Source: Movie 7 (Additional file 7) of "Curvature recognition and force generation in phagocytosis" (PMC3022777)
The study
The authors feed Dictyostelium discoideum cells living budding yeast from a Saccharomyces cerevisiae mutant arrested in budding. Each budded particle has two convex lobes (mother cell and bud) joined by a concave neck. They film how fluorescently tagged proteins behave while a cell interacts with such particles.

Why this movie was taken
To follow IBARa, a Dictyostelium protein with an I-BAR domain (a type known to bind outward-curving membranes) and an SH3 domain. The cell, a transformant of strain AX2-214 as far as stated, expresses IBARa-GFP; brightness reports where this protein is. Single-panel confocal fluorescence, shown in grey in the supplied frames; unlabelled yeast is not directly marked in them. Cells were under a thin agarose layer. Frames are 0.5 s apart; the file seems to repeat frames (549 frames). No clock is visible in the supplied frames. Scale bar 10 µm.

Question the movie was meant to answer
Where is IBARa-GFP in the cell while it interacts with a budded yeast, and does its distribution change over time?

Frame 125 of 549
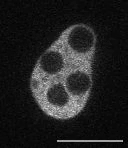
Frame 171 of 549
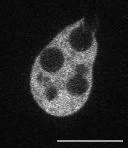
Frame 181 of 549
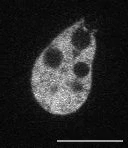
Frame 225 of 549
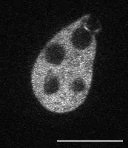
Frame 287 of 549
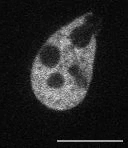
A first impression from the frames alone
IBARa-GFP forms a transient, one-sided bright line at the yeast neck. Frames show a short line appearing at the neck by frame 181, clearly brighter than cytosol from about 204 to 251, faint by 267 and gone by 287. The notes put the peak at about 1.8 times cytosolic brightness. It is strong on only one side. The opposite rim has a dim flare and the band between them is fainter still. A uniform collar cut through its axis should give two similar spots, so recruitment may be local, perhaps on the flank whose rim first passed the neck. An oblique section could also give one bright side. Inference: the line projects into the cleft, so it may be a thin ridge in which two membranes lie within one optical spot, which would amplify a membrane-bound signal.

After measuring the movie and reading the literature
Curvature protein patch marks yeast neck briefly
In one amoeba, a curvature-binding protein gathered for about 42 seconds in a small bright patch on one side of a budded yeast's waist; the source paper already reports this patch, and a single optical slice cannot show whether it is one-sided in three dimensions.

When a Dictyostelium cup meets the waist of a budded yeast, the membrane lining it bends outward towards the particle, the shape an I-BAR protein is expected to bind. What cannot be tested comes first: there is one event, one optical plane, and no membrane or free-GFP control. Whether the protein is one-sided in three dimensions, and why, stays open.

What is seen is clear. A streak of IBARa-GFP appears between mother lobe and bud, grows to about 1.7-1.8 times cytosol, then fades, lasting about frames 178-262, some 42 s. Its contrast is about twice that of the brightest cytosolic grain. It is about 0.6-0.7 by 0.3 µm, near the optical limit. It outshines the opposite rim in 85 of 85 frames, the rim being a median 42% as bright.

The plane moved just before it appeared: the mother outline shrank from 12.3 to 10.2 pixels while other phagosomes shrank or appeared. True onset is therefore hidden. A further shift at frame 246 dimmed the patch and altered the asymmetry, so section position matters.

Focus is not the whole story. While the outline is nearly steady, the patch rises with time (r=0.95) but the opposite rim does not (r=-0.20). During the fade it falls from 160 to 68 grey levels while the band across the neck stays at 45-49, and the cell body still resembles the patch plane. Growth and loss are local. Later absence is weaker evidence, because the plane drifts further from frame 290.

MyoB and Arp2/3 in Movie 8 light both flanks, in 100 and 98 of 100 frames, with median ratios 0.97 and 0.93. GFP-actin in Movie 5 is usually on both flanks but at times as unequal as 0.53. One cell each, different labels: they show that two flanks can be seen in a slice, not that IBARa differs.

The paper holds the main result: 42 s at the neck in the movie legend, small bright patches lost before release in the text, and this patch on one side in Fig. 8d,e. Two of three cells in Fig. 8 are one-sided and one is two-sided, against a fixed leading-flank rule. Purified IRSp53 also coats membrane tubes unevenly, a distant precedent.

Verdict: a genuine, already published patch. Its one-sidedness is real in this slice, undiscussed in the passages read, and most simply explained by a few discrete patches sampled off-centre.

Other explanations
(1) True recruitment only to the flank whose rim first passed the neck. For: 85 of 85 frames brighter on the longer flank, and selective growth and loss there. Against: 1 event and one plane; 1 of 3 cells in Fig. 8 is two-sided; which rim passed first was not tested, as the plane moved at that time. About 0.15. (2) Even collar, one-sided by tilt alone. For: section shifts at onset and at 246; asymmetry changes with section. Against: the band crossing the neck is continuous but dim, and rim and band do not rise and fall with the patch. About 0.1. (3) Ridge in which two membranes share one optical spot. For: elongated shape of optical-limit width. Against: rim opposite is also thin but not bright. No membrane dye, so it may contribute; not separable. (4) Noise, mobile cytosolic cluster, saturation or compression: rejected, below 0.02.

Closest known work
PMC3022777 (source, opened): same cell, patch and duration. What is left is only the measured inequality of the two sides and the section-shift caveat. PMC4634128 (opened): purified mammalian IRSp53 I-BAR separates into protein-rich and nearly bare domains on membrane tubes at low tension and density; a precedent for uneven I-BAR coating, but on far thinner tubes and without phagocytosis. PMC8260224 (not opened, abstract): IRSp53 around HIV-1 Gag assembly sites. Searches of the open set returned no later dedicated IBARa paper; one may exist outside it.

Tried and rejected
Duplicate frames: rejected. First trace picked up right-hand cytosol, replaced by local-contrast tracking. After about frame 267 that tracker jumps to the cup flank, so those values were discarded; a check uses a sector around the mother lobe, whose late rise to 0.67x cytosol may include cup wall. Patch brightness against radius over 178-270 correlates weakly (-0.15), so focus alone does not explain the time course. The first S8 flank ratio could have picked two maxima on one flank; re-done with separated blobs: MyoB 100 of 100 frames, median 0.97, minimum 0.76; ArpC1 98 of 100, median 0.93, minimum 0.66. These are one cell, displayed colours near clipping, so ratios are rough. The S5 ratio keeps the a check weakness and ranges from 0.53 to 0.98, so actin there is at times unequal too.

